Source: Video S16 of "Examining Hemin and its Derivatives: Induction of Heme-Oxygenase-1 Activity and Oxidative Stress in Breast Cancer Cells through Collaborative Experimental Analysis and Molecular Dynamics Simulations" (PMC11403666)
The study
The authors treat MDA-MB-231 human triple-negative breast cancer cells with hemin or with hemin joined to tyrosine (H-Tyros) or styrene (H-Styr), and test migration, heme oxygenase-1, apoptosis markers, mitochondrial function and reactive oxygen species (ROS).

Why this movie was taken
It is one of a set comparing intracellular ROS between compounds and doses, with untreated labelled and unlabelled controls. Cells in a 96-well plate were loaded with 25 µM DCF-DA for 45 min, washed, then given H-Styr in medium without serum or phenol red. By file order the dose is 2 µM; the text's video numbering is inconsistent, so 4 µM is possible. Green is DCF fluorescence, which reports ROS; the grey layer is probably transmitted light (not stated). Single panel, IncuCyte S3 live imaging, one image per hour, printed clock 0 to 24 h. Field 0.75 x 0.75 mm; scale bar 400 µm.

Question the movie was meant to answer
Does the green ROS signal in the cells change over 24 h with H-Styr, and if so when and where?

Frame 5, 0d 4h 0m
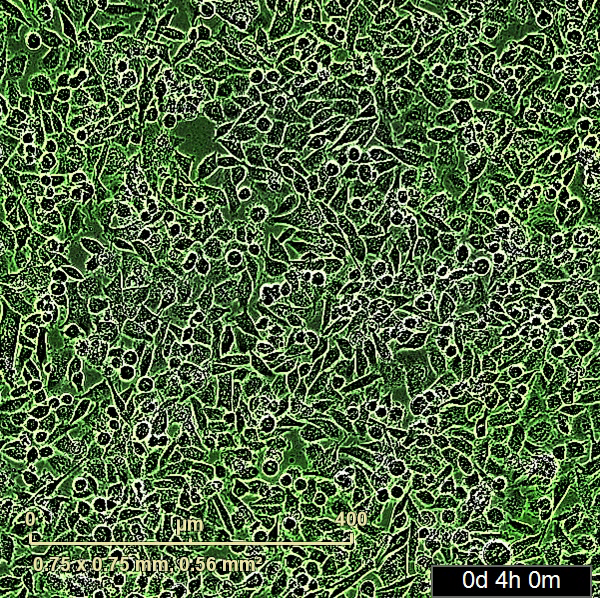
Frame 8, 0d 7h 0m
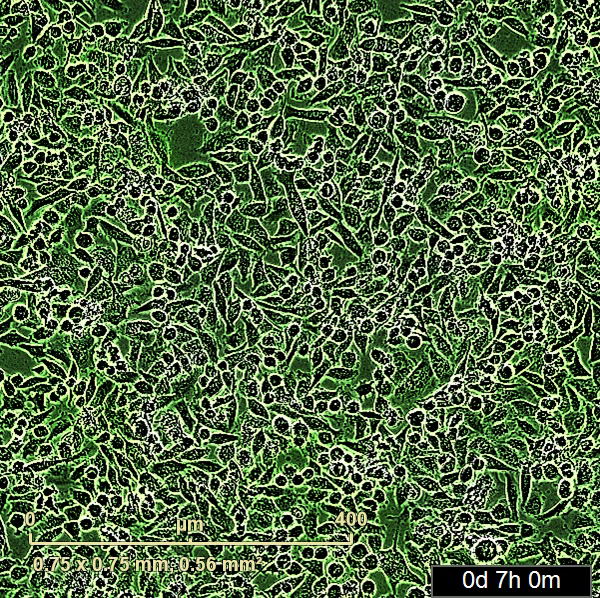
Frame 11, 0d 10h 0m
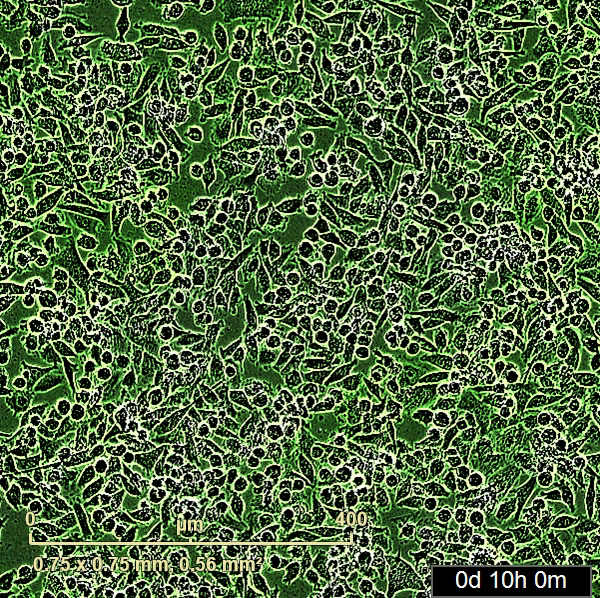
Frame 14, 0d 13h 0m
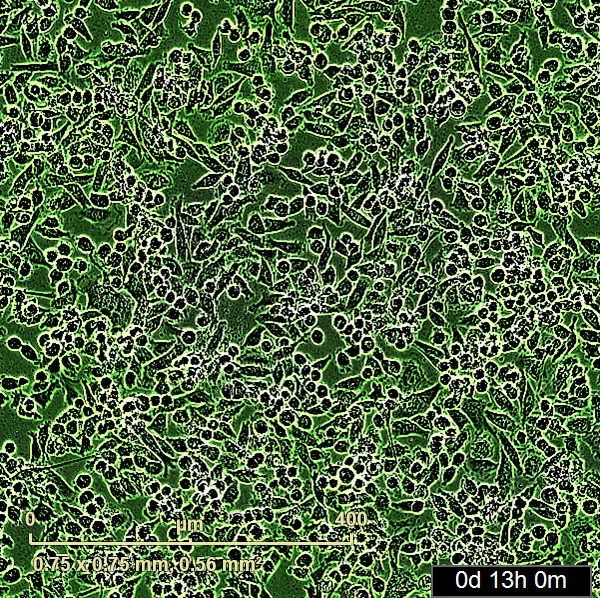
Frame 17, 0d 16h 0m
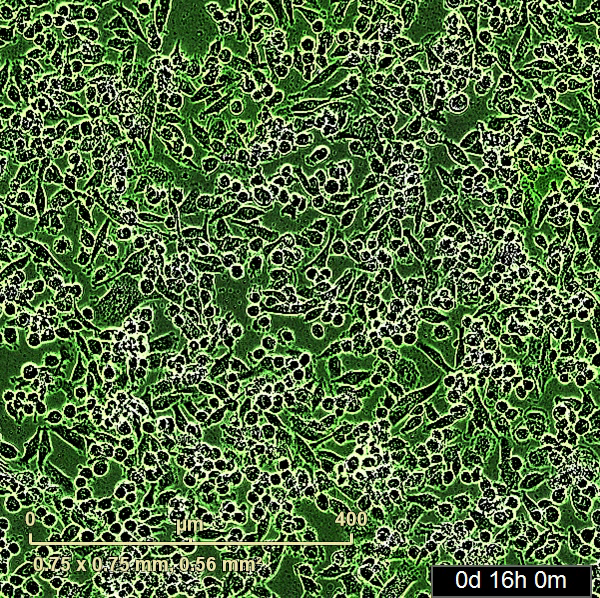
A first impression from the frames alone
A nearly continuous layer separates into compact round-cell clusters and bare lanes without evident lysis, resembling dewetting. Frames: the layer is almost closed at 4 h, opens from about 7 h, and by 19-24 h consists of grape-like groups of round cells bridged by spindle cells. The cells gather together instead of disappearing, and many keep protruding. Knowledge: a layer can retract when contractility and cell-cell cohesion exceed adhesion to the substrate, but MDA-MB-231 cells are mesenchymal and normally weakly cohesive, so strong clustering is unexpected. Earlier notes say gaps shrink in two probable untreated wells, although those started sparser. Inference: H-Styr, heme products or carbon monoxide, serum removal or crowding may weaken matrix adhesion or raise contractility.

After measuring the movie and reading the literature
Bare gaps open in cell layer under H-Styr
In all three movies of breast cancer cells given the hemin-styrene compound (one field each), a nearly closed cell layer opens bare gaps over a day while gaps shrink in two untreated movies, but the treated layers began more crowded, so compound and crowding cannot be separated.

First, what is missing. No control field starts as crowded as the H-Styr fields, there is one field per condition, and no viability dye or adhesion marker. The cause therefore cannot be settled; the only density test available, matching nearly closed tiles, is inconclusive.

What is seen: bare gaps open in 3 of 3 H-Styr movies. In the main movie bare area rises from 1.9% at 4 h to 11.4% at 24 h, starting about 7-8 h; in the 4 uM movie from 0.5 to 11.7%, and at 8 uM from near zero to 6.3%. In 2 of 2 untreated movies gaps shrink (12.8 to 7.2%, 20.9 to 6.5%), and with 2 uM hemin they stay level. The measure thus detects change both ways.

The dewetting reading is not supported. Countable objects fall in 3 of 3 H-Styr movies (22-33%) and rise in 2 of 2 untreated (22-33%). Piles hide cells, so loss is not proven, but 'they gather instead of disappearing' does not hold. Pile-up area and unevenness of cell counts are not above controls. Some spindle cells stay motile at gap edges.

My preferred reading, at about 50%, is rounding and partial detachment of stressed or dying cells. Round, beaded cells and debris-like dots are visible late in two H-Styr movies, unlike one untreated crop. But automatic measures give it little support: axis ratio in the main movie is 0.627 at 1 h and 0.637 at 24 h, object area also falls 15-20% untreated, and noisy round-cell counts do not rise. There is no dose order.

Crowding without serum is a serious rival (30%). H-Styr fields start at 759-836 objects against 500-558. Nearly closed tiles end at 6.4, 8.1 and 2.7% bare at 2, 4 and 8 uM, against 3.9 and 2.0% untreated and 1.8% hemin: the 8 uM field is not separate.

The paper does not appear to report the opening. It shows highest PARP-1 cleavage with H-Styr but caspase-3 cleavage below control, and slower scratch closure. Its H-Styr DCF signal falls after 9-12 h, while gaps open; whether cell loss contributes is untested, and gap green rises equally with hemin, where gaps do not open. Rounding then detachment is known for drug-stressed MDA-MB-231 (PMC5431940); what remains is this instance and its hourly course. A density-matched untreated field with a live/dead dye would decide.

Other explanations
1) Overcrowding plus serum withdrawal, not the compound, about 30%. For: H-Styr fields start at 759-836 objects against 500-558 in the others; closed untreated DCF tiles go 1.3 -> 3.9%. Against: untreated wells reach 657-666 objects at 24 h and their gaps still close overall; 2 and 4 uM closed tiles open more. Not excluded.
2) Active dewetting of a viable cohesive sheet (first reader), about 10%. For: lanes, bridging spindle cells, protruding cells at edges. Against: object count falls in 3 of 3 H-Styr movies, pile-up and Fano not above controls. Viability, contractility and cohesion untested.
3) Well, position or washing differences, about 10%. One field per condition; three wells agree but may sit together on the plate.
4) Display or focus artefact: gaps are visible bare plastic; effectively excluded.

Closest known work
Nearest opened: PMC5431940: MDA-MB-231 under metformin plus 2-deoxyglucose become round and then detach; about 95% of floating cells viable. Same: drug-stressed MDA-MB-231 rounding and leaving the substrate. Differs: other drugs, days, no gap kinetics. Left as new: hourly gap opening in H-Styr wells of this one experiment.
PMC11403666 (source, opened): apoptosis marker and slower wound closure with H-Styr; gap opening not found.
PMC11935252 (opened by passages): related hemin derivatives; H-Tyros and H-Tyra keep metabolic activity above 80%; H-Styr viability not in the passages read, and the styrene paper it cites was not available to me.
Not opened, abstracts only: PMC2656544 (E- or P-cadherin expression increases MDA-MB-231 aggregation); PMC8278480 (MDA-MB-231 spheroids under simulated microgravity); PMC7511955 (hemin ROS and cytotoxicity in colon cells); PMC11908352 (active wetting in breast epithelial cells).

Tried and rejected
Absolute red-channel gap threshold missed obvious gaps. Ring-template round-cell counts too noisy; they showed no rise in main (104 at 1 h, 50 at 24 h) and a fall at 8 uM (104 -> 34), against rounding, but missed many visible round cells. Shape and area segmentation imperfect in piles and did not separate H-Styr clearly. Pile-up and Fano gave no clustering above controls. Density matching by tiles is weak: few overlapping untreated tiles, 8 uM not separated; at the looser threshold only 0 and 2 untreated tiles were closed enough to compare, and some open untreated DCF tiles opened further (7.5 -> 9.5%, n=17, strict). Single cells not tracked: hourly steps too coarse. Searches found no direct match.

